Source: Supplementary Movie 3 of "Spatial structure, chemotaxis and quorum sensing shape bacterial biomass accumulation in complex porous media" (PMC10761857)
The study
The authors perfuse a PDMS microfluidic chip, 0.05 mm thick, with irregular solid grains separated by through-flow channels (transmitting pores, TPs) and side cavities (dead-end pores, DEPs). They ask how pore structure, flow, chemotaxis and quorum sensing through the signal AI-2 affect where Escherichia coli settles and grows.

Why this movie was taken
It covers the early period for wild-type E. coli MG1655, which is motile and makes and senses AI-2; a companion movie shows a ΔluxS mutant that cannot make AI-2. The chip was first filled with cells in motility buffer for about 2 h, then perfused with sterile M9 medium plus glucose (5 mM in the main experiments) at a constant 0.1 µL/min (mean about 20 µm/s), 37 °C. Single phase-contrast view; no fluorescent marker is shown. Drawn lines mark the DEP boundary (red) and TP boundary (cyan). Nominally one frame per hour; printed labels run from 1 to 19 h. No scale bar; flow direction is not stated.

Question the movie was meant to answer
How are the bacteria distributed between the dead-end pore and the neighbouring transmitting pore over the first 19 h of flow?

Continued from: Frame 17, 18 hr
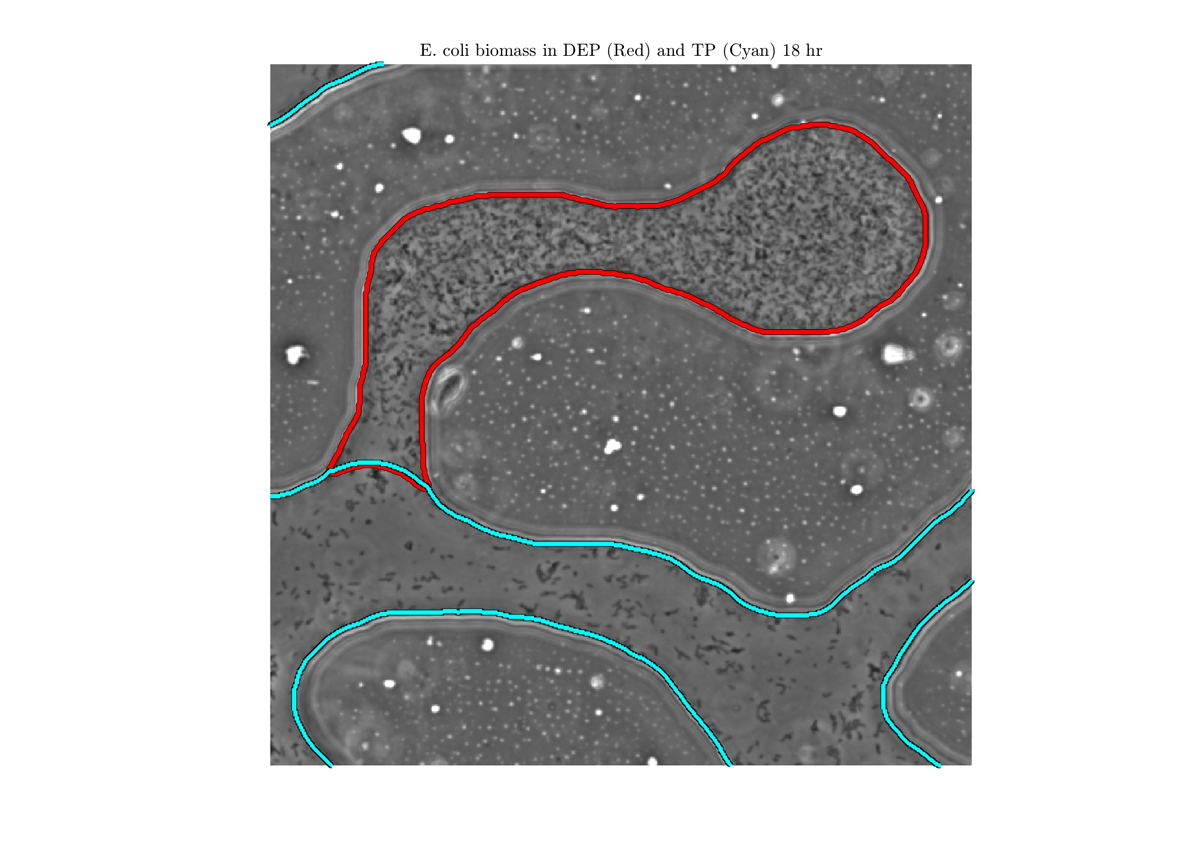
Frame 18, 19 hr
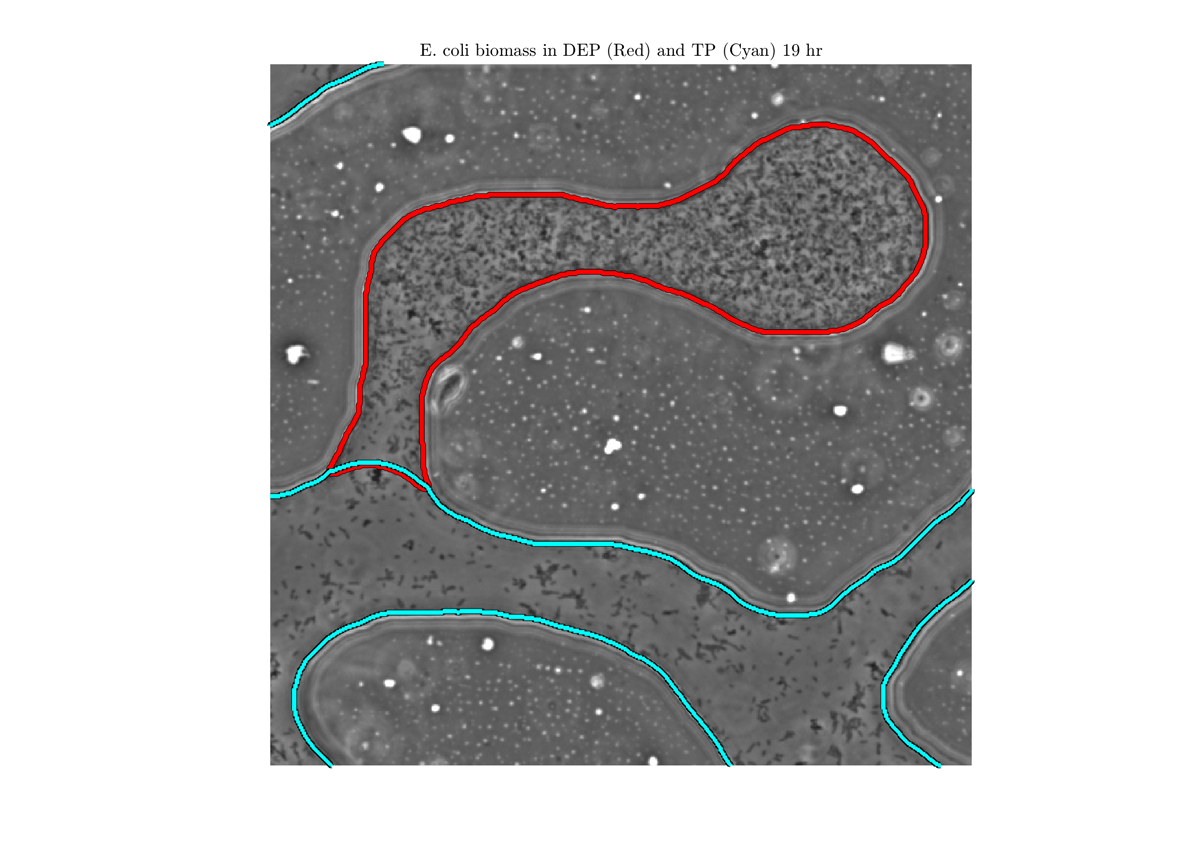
The population's state at 19 h is not shown either: all cells, swimmers included, occupy exactly their 16 h positions. The denser channel, the dark spots in the bulb and the compact cluster at the mouth are the 16 h features seen again, so no growth, aggregation or detachment can be read from them. In the companion wild-type biomass movie, signal in a dead-end pore of the same shape about doubles between 16 and 20 h, so growth there probably continued.

The last state this movie documents, at 16 h, has bacteria crowding the dead end throughout except near its mouth, while the flushed channel holds scattered rods and short groups, most of them attached. Retention plus growth could explain this contrast; whether AI-2 attraction adds to it needs the ΔluxS comparison.

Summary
Wild-type E. coli divide between a flushed channel, which renews glucose but should remove unattached daughters, and a dead-end pore, where cells and AI-2 can linger. At 1 h both hold sparse rods at similar density. By 4 h the dead end is about sevenfold richer than at the start, led by its inner neck; by 7 h the bulb has caught up or leads. The bulb crowds until cells overlap at 13 h, and the bend and limb then fill toward the mouth by 16 h. The bulb's later levelling-off is at least partly an effect of overlap: in the companion biomass movie, signal in a pore of the same shape rises about 3.5-fold from 10 to 16 h and doubles again by 20 h. The channel gains steadily throughout, doubling about every five hours. Most of its rods hold their places from hour to hour, so they are attached cells whose daughters partly remain.

The frames printed 18 and 19 h repeat the 15 and 16 h frames cell for cell, which swimming and growing bacteria could not do. The evidence ends at 16 h.

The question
Bacteria become much denser in the dead end than in the neighbouring channel. The contrast is absent at 1 h, about threefold in visible cells at 4 h and about fourfold at 7–10 h. It appears to narrow to two- to threefold by 13–16 h, because the channel gains while overlap hides cells in the dead end; the companion biomass signal instead keeps widening. Within the dead end, density falls from the bulb toward the mouth, although the neck is close behind. The movie answers the distribution question qualitatively to 16 h, not to 19 h, and covers one pore.

In the ΔluxS movie, the same-shaped dead end also fills, with visible density like the wild type's by 13 h, so AI-2 is not required for colonising it. The early bias is missing, however: the mutant's channel is denser than its dead end at 4–7 h, and its bulb does not lead its neck before 13 h. This fits AI-2 helping to concentrate wild-type cells in the dead end. Stronger attachment of the mutant in the channel, already visible at 2 h, or the reduced motility reported for ΔluxS in other work [PMC5056481] could also contribute. Cell tracking, replicate chips and a ΔlsrB mutant would help separate these.

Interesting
The dead-end population stays thin near the mouth from 4 to 16 h, but this zone shrinks in the focal layer, from about the outer quarter of the pore's length at 10 h to about the outer eighth by 13–16 h. Loss to the channel, perhaps aided by flow entering the mouth, could set this edge, with a denser interior pushing it outward. I am confident of the pattern and moderately so of the cause. Tracer beads, changed flow rates and a non-motile mutant would test it.

Channel cells hold their positions and form short, branched groups, whereas most dead-end cells rearrange within an hour and dark clumps in the bulb did not persist. Confidence in surface attachment is high. Channel rods also look longer, but from 1 h onward, so flat-lying attached rods are a better guess than richer feeding. Fast imaging, adhesin mutants and a growth-rate reporter would help.

The bulb crowds early and the bend and limb fill later. Swimmers spilling outward could produce this, as could faster division near the glucose supply. Confidence in the visible sequence is moderate, because overlap hides late growth in the bulb; in either cause it is low. Varying glucose, tracking cells and mapping division would distinguish them.

